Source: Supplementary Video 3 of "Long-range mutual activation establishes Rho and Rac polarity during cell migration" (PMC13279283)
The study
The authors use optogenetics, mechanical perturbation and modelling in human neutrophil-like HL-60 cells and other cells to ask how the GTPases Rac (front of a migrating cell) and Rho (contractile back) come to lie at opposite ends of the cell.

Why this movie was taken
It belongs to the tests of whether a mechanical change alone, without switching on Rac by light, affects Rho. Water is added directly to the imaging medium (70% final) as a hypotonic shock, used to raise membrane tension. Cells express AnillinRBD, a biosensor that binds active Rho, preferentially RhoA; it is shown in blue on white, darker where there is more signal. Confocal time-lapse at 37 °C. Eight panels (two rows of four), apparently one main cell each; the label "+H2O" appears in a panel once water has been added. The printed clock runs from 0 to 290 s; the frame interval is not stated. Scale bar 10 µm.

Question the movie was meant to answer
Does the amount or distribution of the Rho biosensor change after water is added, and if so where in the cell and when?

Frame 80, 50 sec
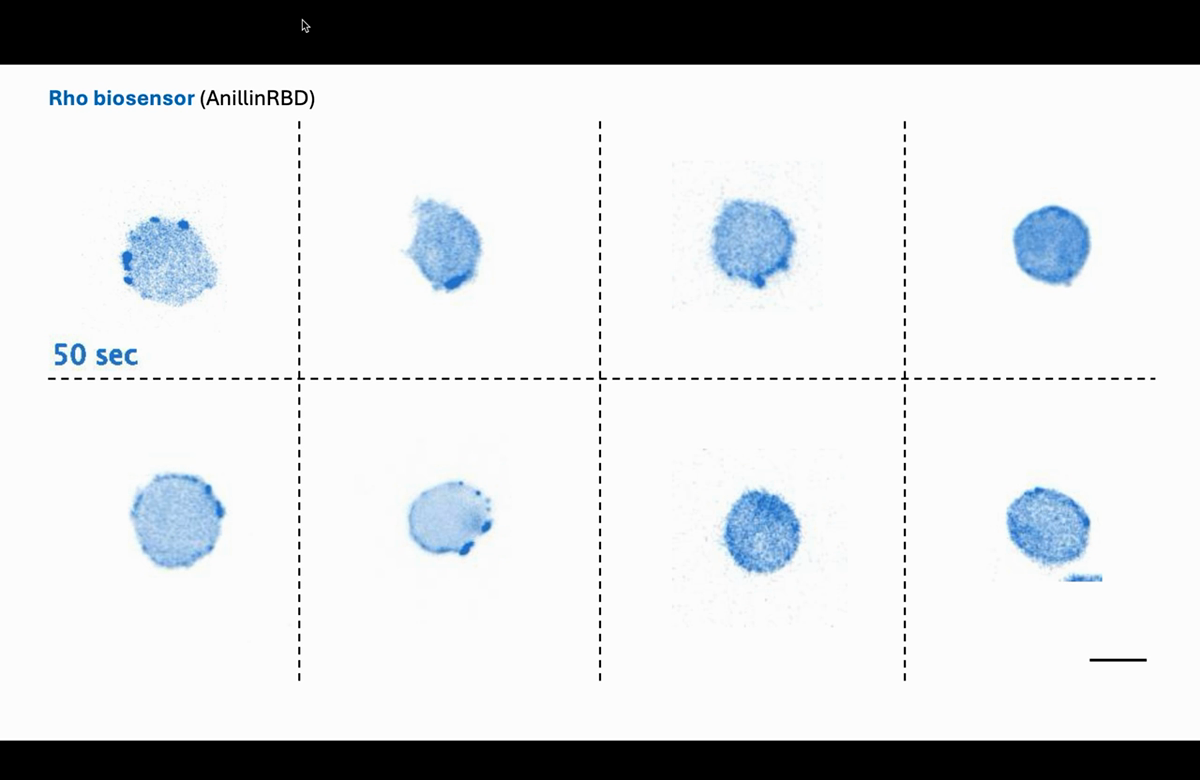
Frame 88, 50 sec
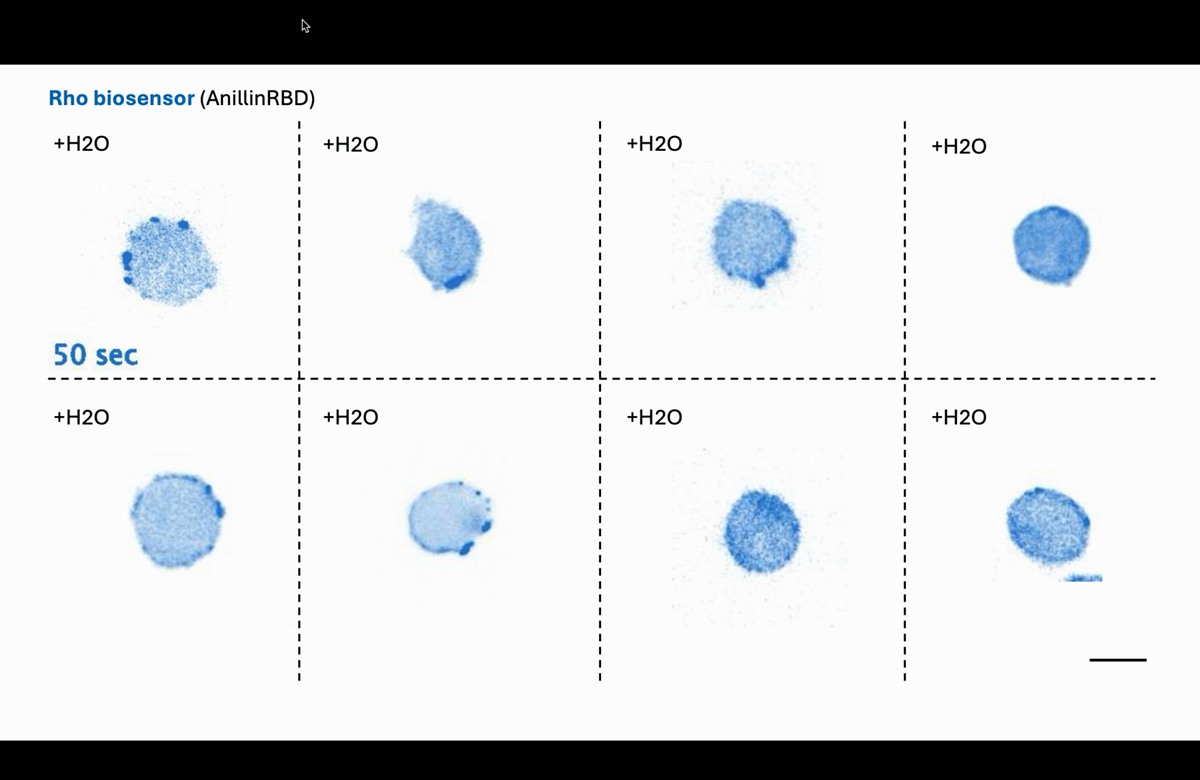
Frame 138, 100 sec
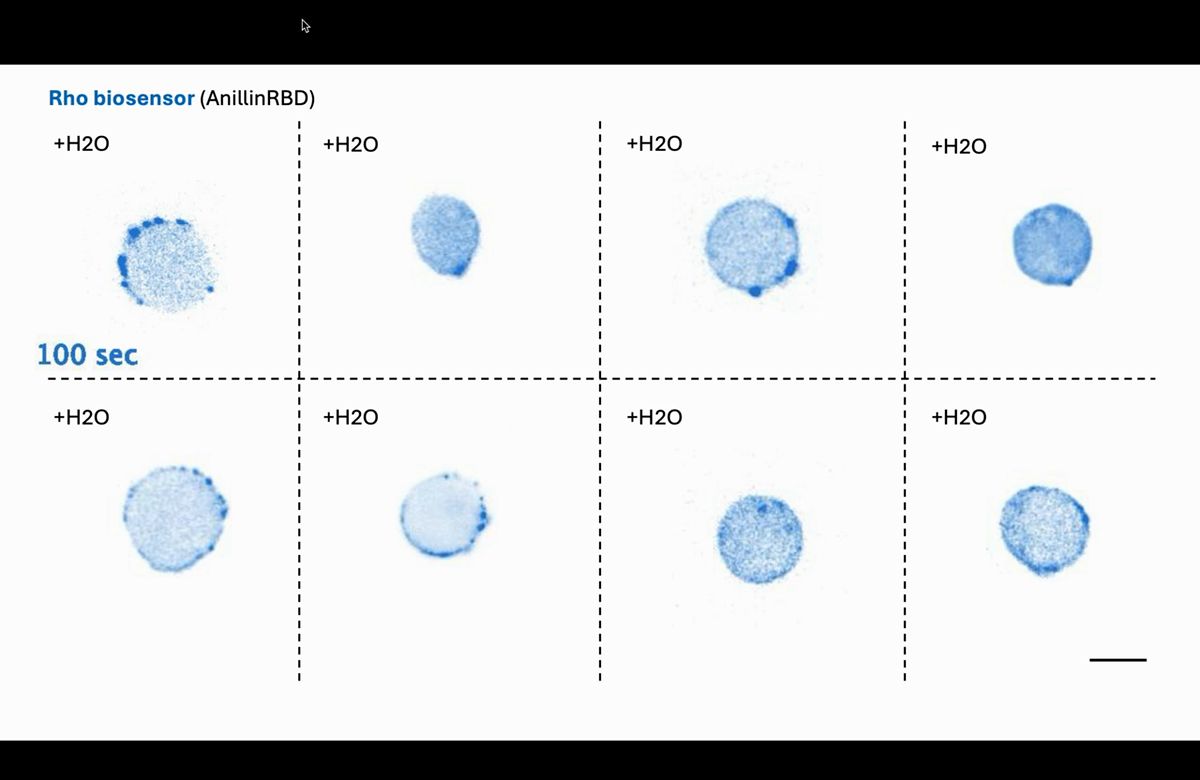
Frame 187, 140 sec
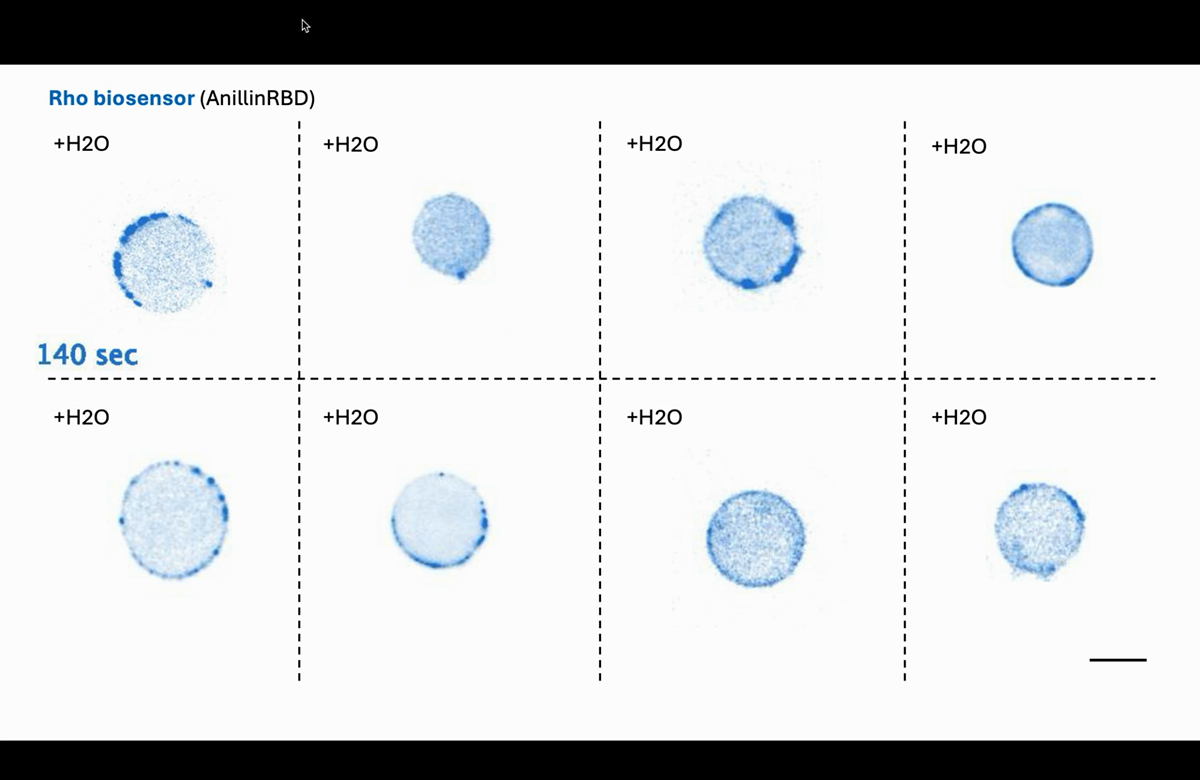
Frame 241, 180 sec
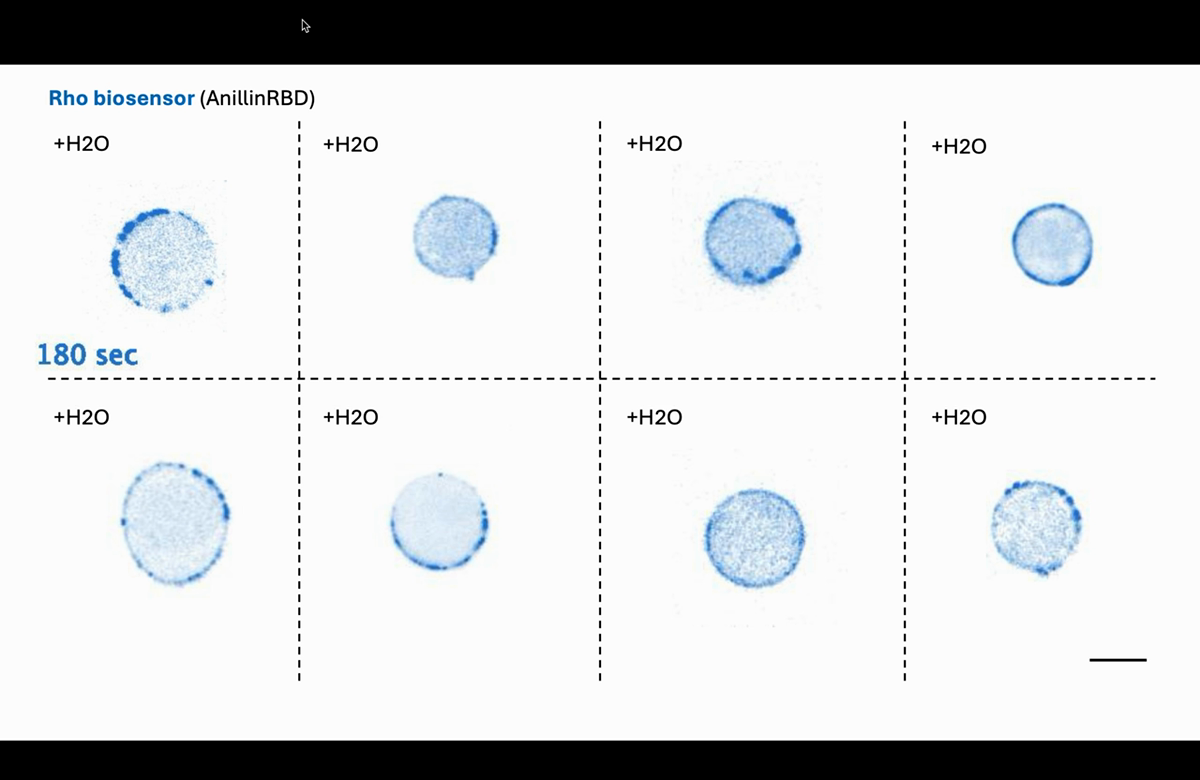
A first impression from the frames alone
A polarised cell loses both front and rear, then builds Rho on a new axis. Seen: before water this cell has a ragged sensor-poor front and an AnillinRBD rear cap. After water the front is gone by about 80 s and the cap shrinks to a tip. A new arc appears beside the tip from about 150-160 s and condenses into one thick flank plaque by 290 s. The tip stays in place while the arc forms, so whole-cell rotation is unlikely. Known: if front and back only inhibited each other, losing the front should release Rho, not weaken it at the rear. Inference: the shock may erase the existing axis and let feedback pick a new Rho site. Cells that had Rho domains but no overt front mostly kept Rho on the same side, so front collapse may be what erases the memory. This is one cell.

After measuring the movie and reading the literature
One swollen cell shifts its Rho patch sideways
In one of eight water-shocked neutrophil-like cells, a rear Rho patch that had condensed only about 10 seconds before the water faded, and a separate Rho arc then grew 70-80 degrees away on a flank that was already no poorer in Rho than the rear.

What cannot be tested comes first. This movie has no Rac, membrane or tension channel for this cell, no nuclear marker and no isotonic control. Cause is therefore open, and everything below concerns one cell of eight.

The cell starts with thin protrusions at upper left and a diffuse Rho-sensor haze at lower right. The protrusions are gone by about 80-100 s, after water at 50-60 s. A new arc then forms on the right flank, apart from a lingering rear tip, and thickens into a plaque. The net Rho direction moves 78 degrees, and the end point holds over nine mask settings. Tip and arc are visible together from 130 to about 190 s, which excludes in-plane rotation of that size. Tilt out of plane is not excluded.

The story of an erased axis is weaker. The compact cap condensed only at 40-50 s. At 0-40 s the flank was as bright as the rear and brighter than the left side, and the direction was wandering. So a young axis moved towards a pre-biased flank. In the first reader's favour, raw rear signal does fall to 69, below its starting 82-97, at 210 s, and raw arc onset is 150-160 s as stated. The rear/cytoplasm ratio hid both, because the cytoplasm dims.

This cell swells late, from about 130 s against 60-90 s in the other seven, and the arc follows by 20-30 s. That suggests the tension-linked Rho rise reported by the paper, but several measurements do not support it. The whole rim gains nothing in raw units (x1.02). The rise in rim/cytoplasm is matched in proportion by a Rictor-knockout cell. The lag from swelling to Rho rise is inconsistent across cells. The safest wording is redistribution of rim Rho during swelling.

Does front collapse erase memory? Direction changed in 1 of 6 measurable cells. Two other elongated cells kept theirs within 17 degrees but lacked an equally ragged front. Without water, at least 3 of 8 opto-Rac cells gain Rho at the former front after light off, so such movement need not involve swelling. One knockout cell lost its patch and built no arc.

Loss of HL-60 polarity under strong shock is published (PMC4900667). The source paper plots only whole-membrane means under shock, in HL-60, 293T, HeLa and MDCK cells. What remains new is the later position of Rho in a single cell: a modest variant that needs Rac, Rho and nuclear imaging in many migrating cells with isotonic controls.

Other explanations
A. The shock erases an existing axis and feedback picks a new site (first reader): about 20%. For: front lost, raw rear down to 69, arc at a separate place. Against: cap had almost no history; flank pre-biased. The claim that front collapse erases memory has n=1 cell with a clear ragged front that lost direction. Two other elongated cells (lower row 2 and 4) shift -17 and +13 degrees but lack such a front, so they do not test it properly. Their formerly brightest rim bins also dim in raw units (134 to 107 and 133 to 97), so keeping direction does not mean keeping intensity.

B. Rho arriving after a front collapses, or spontaneous repolarisation, independent of swelling: about 15%. For: at least 3 of 8 opto-Rac cells gain Rho at the former front without water. Against: this arc lies at 0-100 degrees, between old rear and old front. No isotonic control.

C. Focus change or out-of-plane tilt as the cell rounds: about 12%. For: area falls 12-15%, position moves about 10 px, single plane, flat raw rim total. Against: arc builds smoothly for over 100 s while the tip is still in plane.

D. In-plane rotation: under 3%.

E. Display or bleaching artefact: under 3%. A raw local rise of about 40% occurs while cytoplasm falls; saturation affects peak values, not positions.

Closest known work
Nearest: PMC4900667 (opened, passages read). Neutrophil-like HL-60 cells given 70 mOsm shock, but not 140 mOsm, show raised tether force, loss of polarity and mTORC2 activation. Same: cell type, similarly strong shock, polarity loss. Left as new: where active Rho sits after that loss, seen here in one cell.

PMC13279283, source (opened): mean Rho up and Rac down on shock. Left as new: direction within one cell.

PMC8595366 (opened, passages): optogenetic reversal of HL-60 polarity is multi-step, and weakly polarised cells reorient more easily. Same idea of weak axes being movable; differs in stimulus (receptor), readout (Cdc42) and no swelling.

PMC10553818 (opened; keyword hits gave only references, so used from its abstract): Rac negative feedback permits reorientation.

Abstracts only: PMC6863396, PMC7380942.

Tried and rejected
First kymograph cropped some cells; redone. Direction against threshold and rim width: robust after 50 s, unstable before water.

Does direction change in other cells? +5, +78, +17, +17, -17, +13 degrees in six cells; upper row 4 and lower row 3 had too little rim signal above cytoplasm at the start.

Withdrawn after raw-intensity check: 'the rear never falls below its starting level' and 'arc onset 130-140 s', both effects of dividing by a falling cytoplasm; and use of the rim/cytoplasm rise as support for tension activation.

Swelling-to-rise lag across cells: inconsistent, so not used as support. Opto-Rac kymographs lost the top of several cells to mask and crop; only relocation also visible in frames was counted (lower row 2, 3, 4). Aspiration movie: no shock, no comparable front.

